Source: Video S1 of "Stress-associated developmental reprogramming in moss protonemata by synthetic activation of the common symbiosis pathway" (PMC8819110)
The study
In legumes, the kinase CCaMK and its target IPD3 respond to nuclear calcium signals set off by symbiotic microbes. The authors ask what these proteins do in Physcomitrium patens, a moss that does not host mycorrhizal fungi.

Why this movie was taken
To observe calcium in protonemata (the filamentous stage) given no experimental treatment. The cells express GCaMP6s, a calcium sensor that is brighter when calcium rises, with a nuclear localization sequence; some sensor is also in the cytosol. Single panel, widefield zoom microscope, blue excitation, maximum z-projection. Colour is the Fire lookup table: dark blue is low, through purple, red and yellow to white for high intensity. Filaments have apical (growing tip) and subapical cells. The printed clock (min:s) runs from 00:00 to 60:00 over 301 frames, about 12 s per frame if evenly spaced. Scale bar 100 µm.

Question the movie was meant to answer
How does the nuclear calcium signal behave over time in untreated protonemata, and does it differ between cells?

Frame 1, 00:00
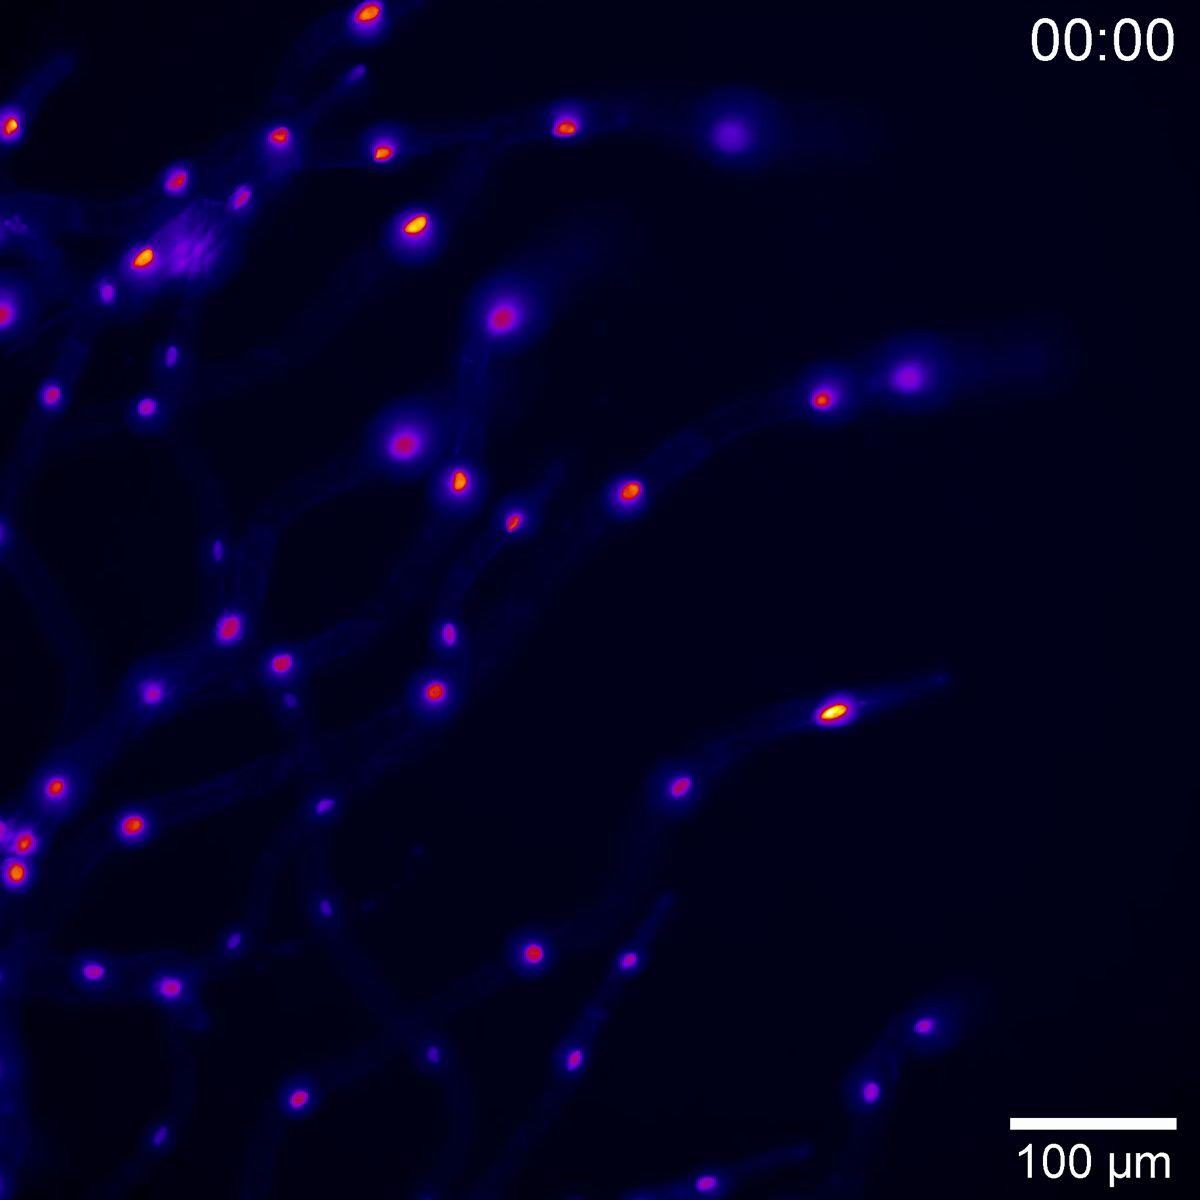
Each protonemal filament is a single file of haploid cells, one nucleus per cell, extended by tip growth and division of its apical cell, while subapical cells can form side branches. GCaMP6s carries calmodulin fused to a modified GFP and brightens when calcium binds, so here it mainly reports calcium in the nucleoplasm. In legumes, the nuclear envelope releases stored calcium through ion channels and pumps take it back up, producing spikes that CCaMK decodes and relays to IPD3. The movie asks whether moss nuclei generate such signals with no microbe or added stimulus, and whether apical and subapical cells differ.

At the start, nearly every cell shows one compact, labelled nucleus against a faint cytosol, so the sensor is largely imported as intended. The nuclei already differ: the apical cell of one filament at the colony edge has among the brightest, well above the next cell back, while several thin filaments have dim ones. One cell near the older, denser part of the colony also shows a streaky extranuclear signal, perhaps cytosolic sensor threading between chloroplasts and vacuole. GCaMP6s has no reference channel, so these differences could reflect calcium, sensor amount or focus; some tip nuclei are clearly blurred. Only changes within the same nucleus over time can reveal calcium dynamics.

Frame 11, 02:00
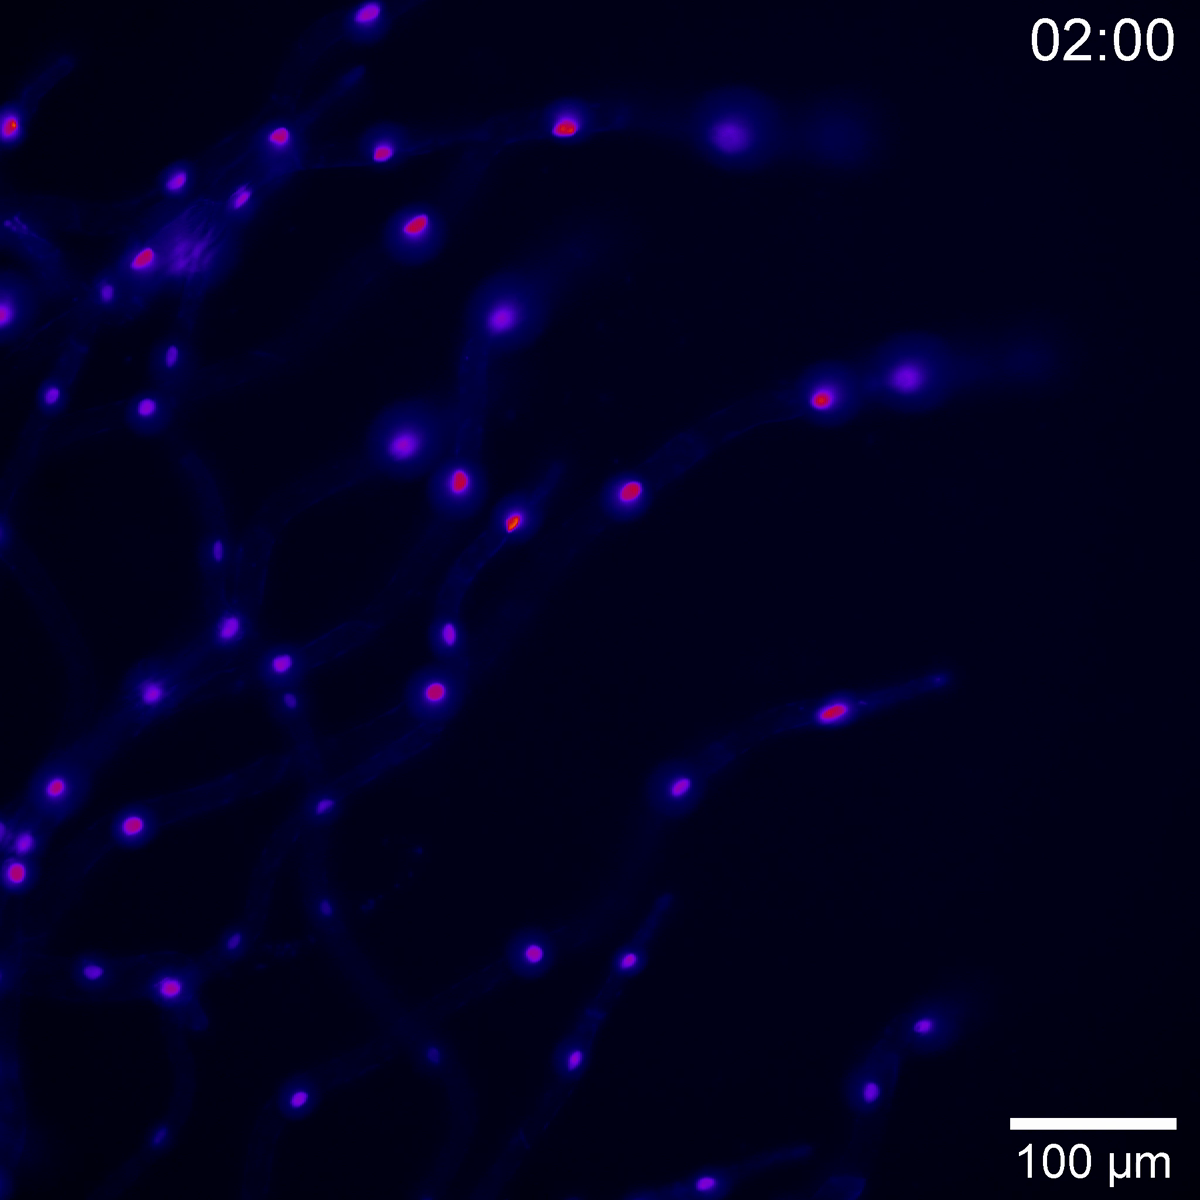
Most nuclei lose GCaMP6s signal together and smoothly, fastest in the first minute and then more slowly, with no obvious spike at the moments shown. The bright apical nucleus at the colony edge falls strongly, and so do its subapical neighbour and many nuclei in the older filaments, so the decline is not confined to one cell type. Nuclear calcium may be settling after a disturbance: other work found that blue or UV-A light raises cytosolic calcium in this moss, and here the excitation itself is blue. Photobleaching would also lower every nucleus at once, and without a reference channel the two cannot be separated.

Bleaching alone fits less well with the uneven drop. The nucleus near the tip of one short filament in the middle of the colony keeps nearly its starting signal while its neighbours dim, perhaps because its calcium is held up or rising. A blurred patch also brightens ahead of the nucleus in the uppermost long filament's apical cell, possibly a cytosolic calcium rise near the growing tip, though a focus shift is possible.

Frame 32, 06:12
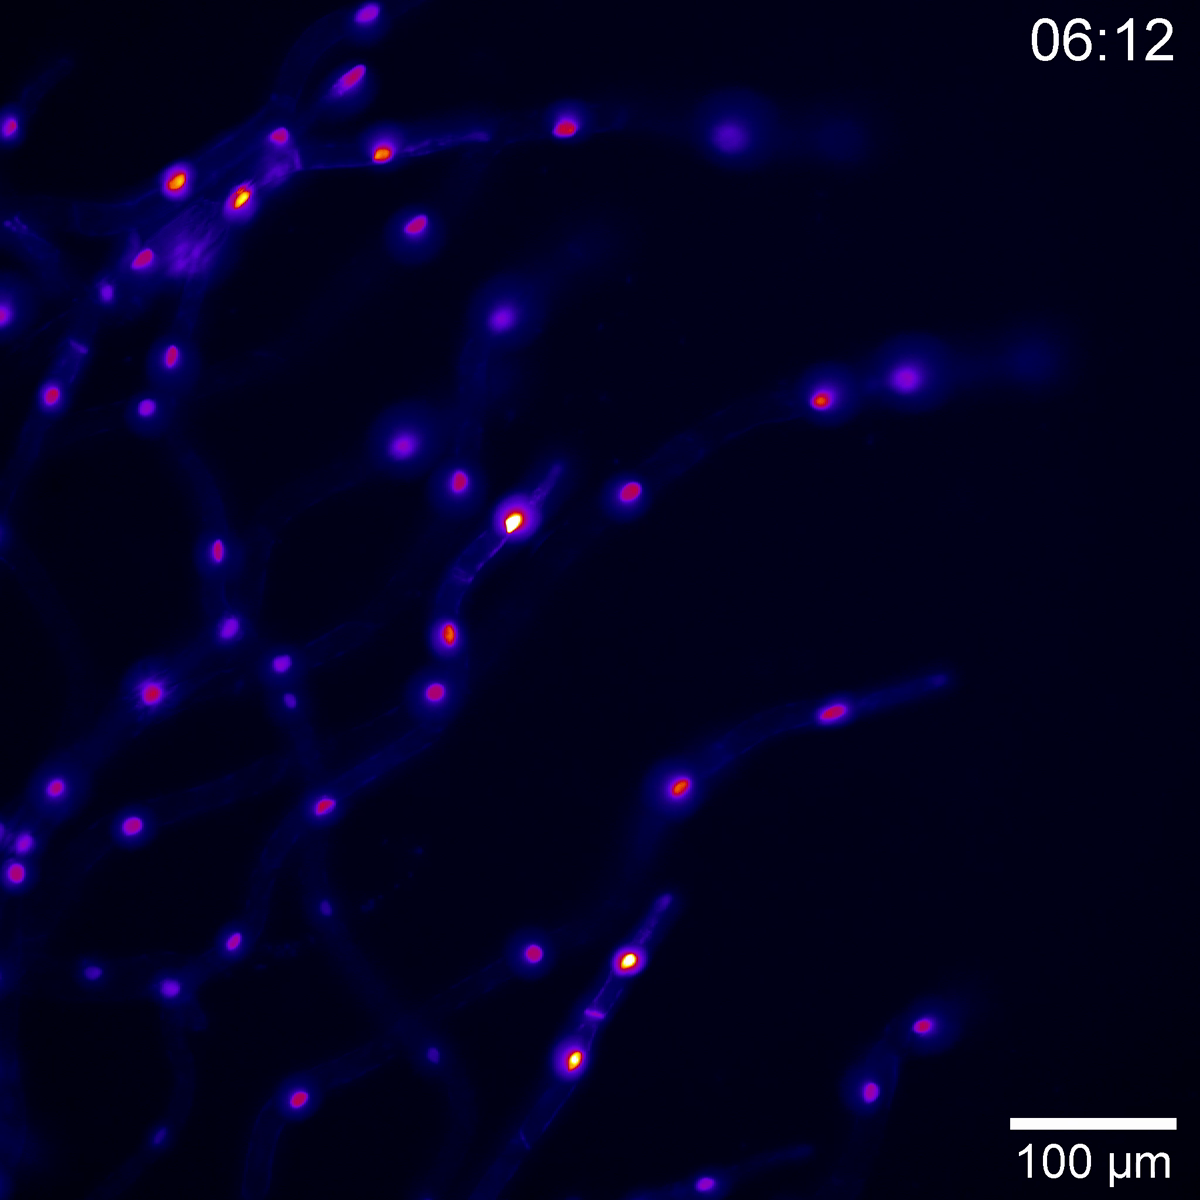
Individual cells now raise calcium at different times, which bleaching cannot explain. The tip nucleus of the short mid-colony filament, which had resisted the earlier decline, climbs first: it rises steeply from about 02:30, peaks near 05:00 and is still bright at 06:12. Its cytosol brightens too, so calcium probably rises throughout the cell. In the thin filament below, the subapical nucleus leads and the apical one follows about a minute later; nuclei in the older part of the colony rise later. Adjacent cells activating in succession could mean a signal passing between them, perhaps through plasmodesmata, or merely similar timing. Several large-filament nuclei stay nearly steady, so the response is not colony-wide.

The growing tips also fire: between 03:00 and 05:00, at least six filament tips each show a cytosolic rise lasting about a minute, at their own times. Most leave the nearest nucleus nearly unchanged, but the lower edge tip peaks near 05:00 and its apical nucleus follows by 05:36. Tip calcium can thus precede a nuclear rise without being sufficient for it. The sustained nuclear rises look longer than typical legume spikes, and blue excitation remains a possible trigger.

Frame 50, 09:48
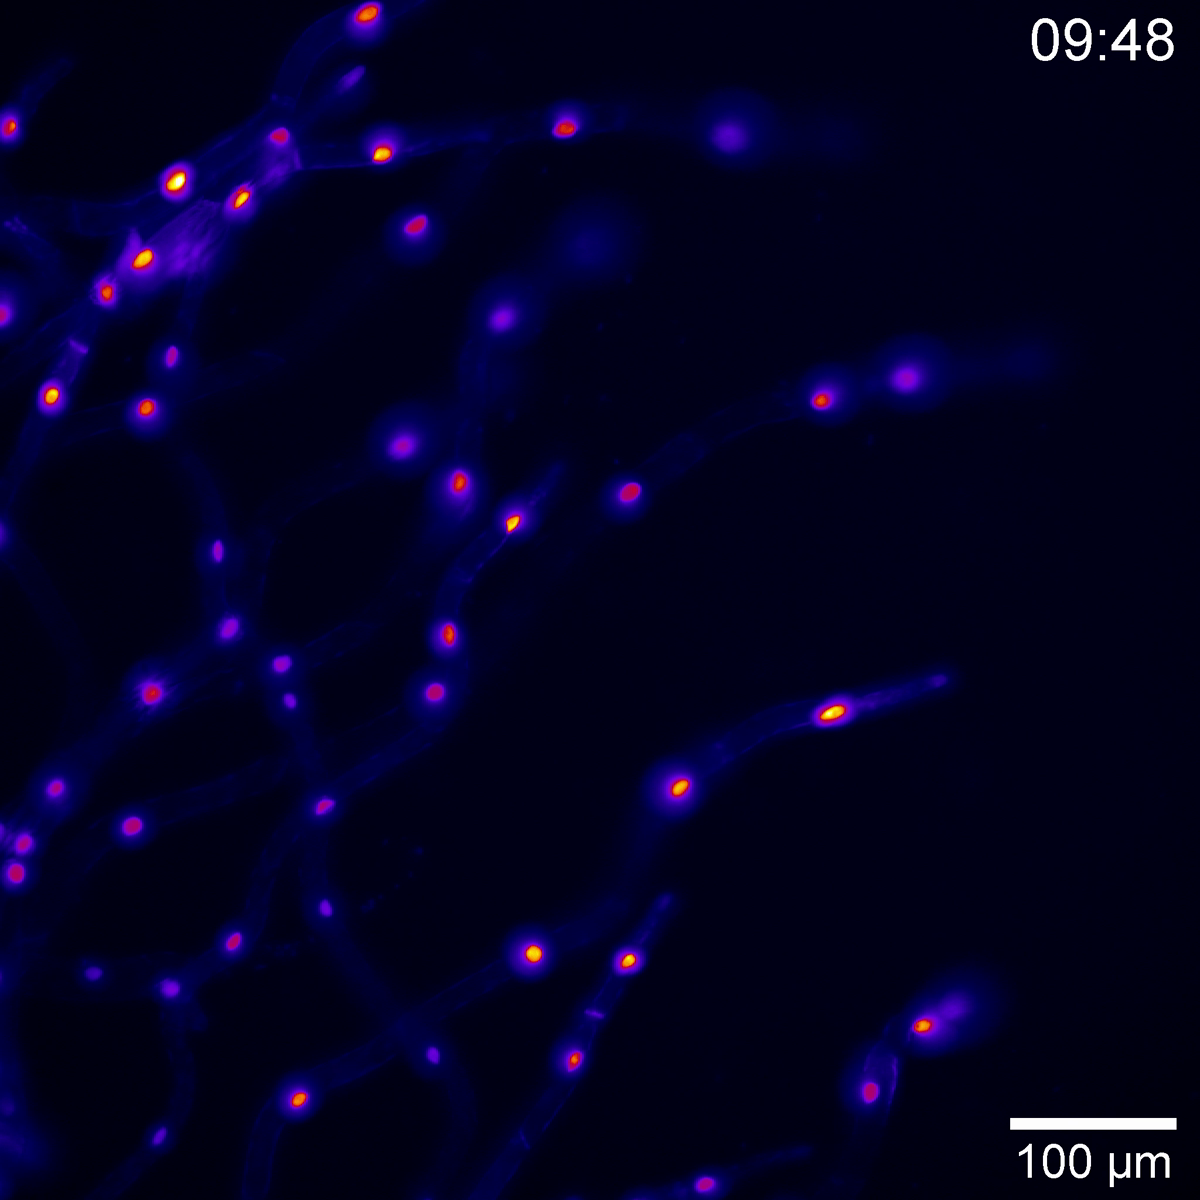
Nuclear calcium rises now reach new cells as the first responders recover. The tip nucleus of the short mid-colony filament and the pair in the thin filament below lose GCaMP6s signal over about three minutes, probably as pumps clear calcium, although bleaching could contribute.

In the long filament between them, the subapical nucleus is strongly bright by 07:24 and the next cell back follows from about 08:00. The apical nucleus comes last, passing half of its rise near 09:12 and still climbing at 09:48. Three neighbouring nuclei in line in the older part also brighten in order, at roughly 06:36, 07:24 and 09:24. These sequences are compatible with cell-to-cell spread, but the unequal steps do not prove it.

In that apical cell, the cytosol brightens around 07:12, about two minutes before its nucleus does. The lower edge filament's tip shows the same order at 09:12 and 09:48, so cytosolic calcium may enter or trigger the nuclear rise. It need not: another tip's cytosol brightens around 06:48 and again at 09:48, yet the nearest nucleus barely changes.

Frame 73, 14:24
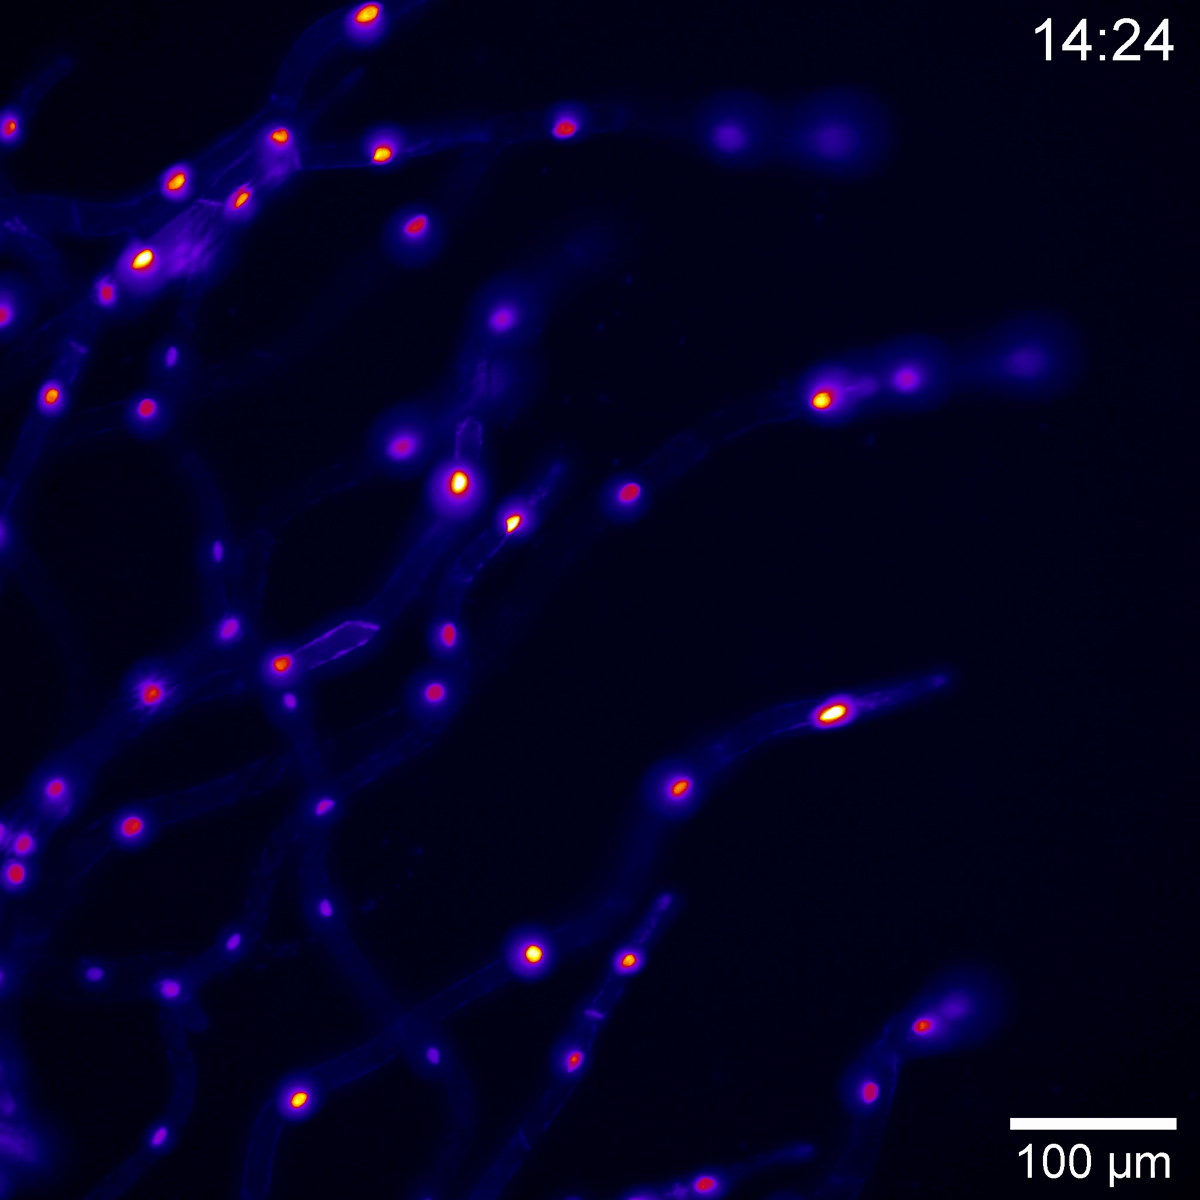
Some cells now generate repeated calcium transients rather than one long rise. In the filament above the short mid-colony one, the tip cytosol brightens at 09:48, and the subapical nucleus peaks by 10:12 and recovers by 12:48. The tip fires again near 13:24, and the same nucleus follows about a minute later, even more strongly. The apical nucleus between them changes little both times. Bleaching cannot produce such recovery and return. By 14:24 the nucleus one cell further back has begun to rise, and cytosol, probably squeezed into a thin layer around the vacuole, outlines the cell ends up to their cross-walls. Calcium release may therefore be spreading from the tip backward, perhaps through plasmodesmata.

Other cells spike as well. In the second long filament from the top, the subapical nucleus peaks near 12:36 and rises again from 14:12, this time together with its own cytosol and the tip. The uppermost filament's fourth nucleus, in the older part, peaks at 12:24 and falls by half within about a minute. The lower edge tip repeats after about five minutes; its apical and then subapical nuclei had followed the first rise by 10:24. So brief, repeated spikes apply only to some cells: the long mid-colony filament's apical nucleus remains high, suggesting a different balance of release and removal.

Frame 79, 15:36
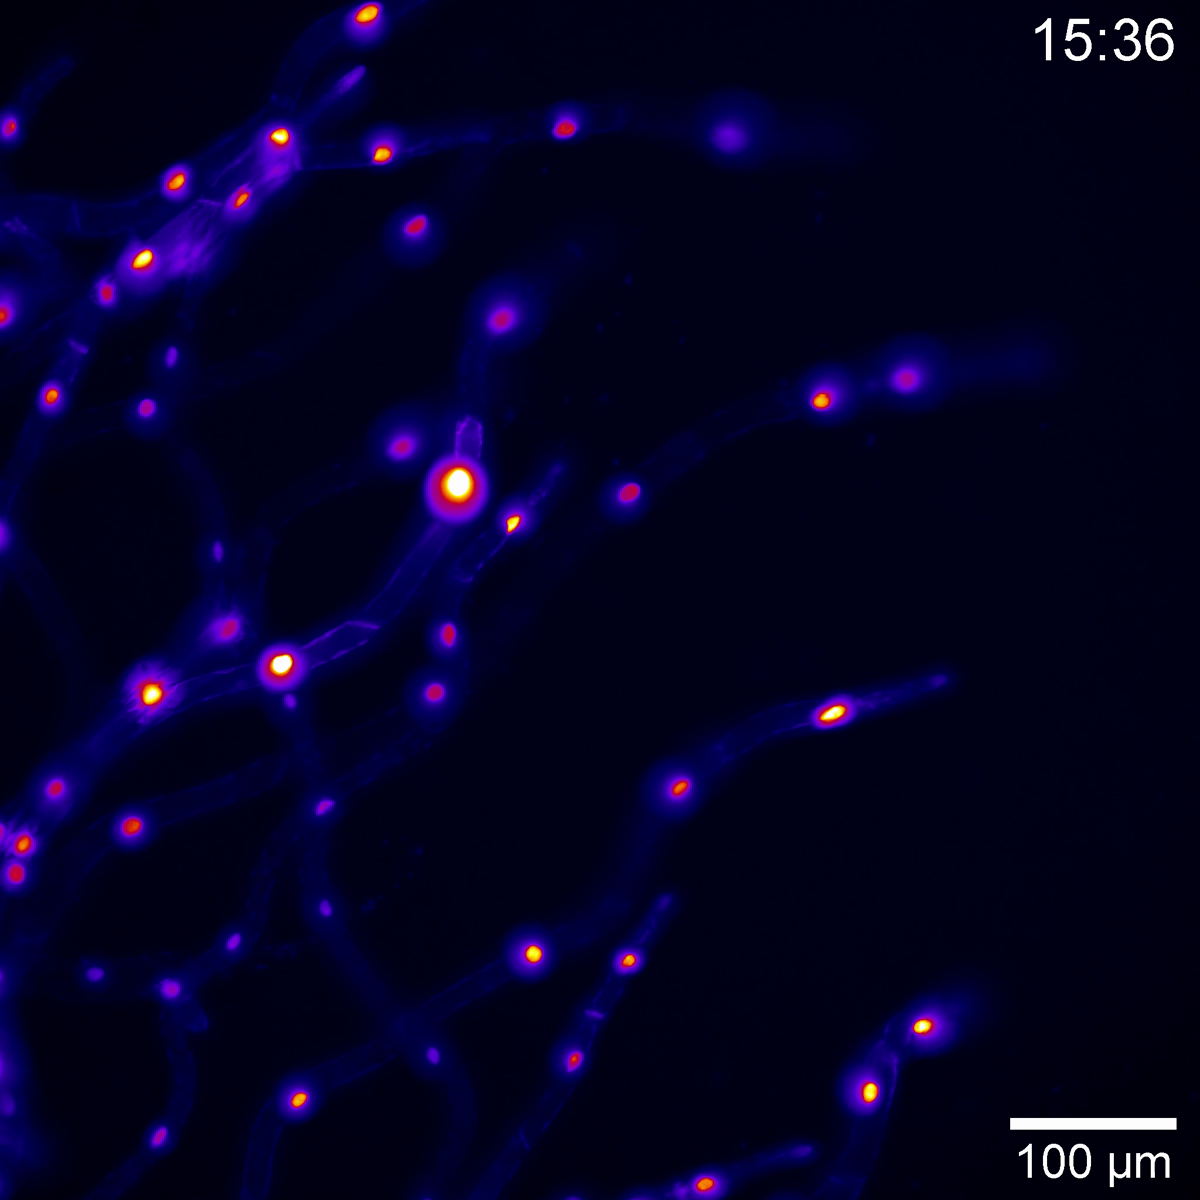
Calcium activation is now moving backward, cell by cell, along the filament above the short mid-colony one. The subapical nucleus strengthens to near saturation by 15:00 and stays there. The next nucleus back makes its main rise between 14:36 and 15:00, and the third stays moderate until about 15:24, then brightens sharply. Steps of about 25 and 50 seconds between nuclei some 150 and 80 µm apart fit a relay, perhaps through plasmodesmata with each cell releasing its own calcium, since simple diffusion would probably weaken and slow.

In the second cell, the cytosol near its front cross-wall was already bright at 14:24, before its nucleus saturated, and it stays bright afterwards. In the first cell, the front cytosol keeps climbing after the nucleus has risen, so the order differs even within the relay. The lower edge filament puts cytosol first: as tip cytosol fades, the nearest nucleus rises by 14:48, then the one behind by about 15:12.

Tip signals do not recruit nuclei uniformly. In the second long filament the apical nucleus barely responds, but the subapical one spikes at 14:36 and is largely back by 15:36. In the uppermost filament both nuclei stay almost flat. Propagation may therefore require a threshold or a responsive cell.

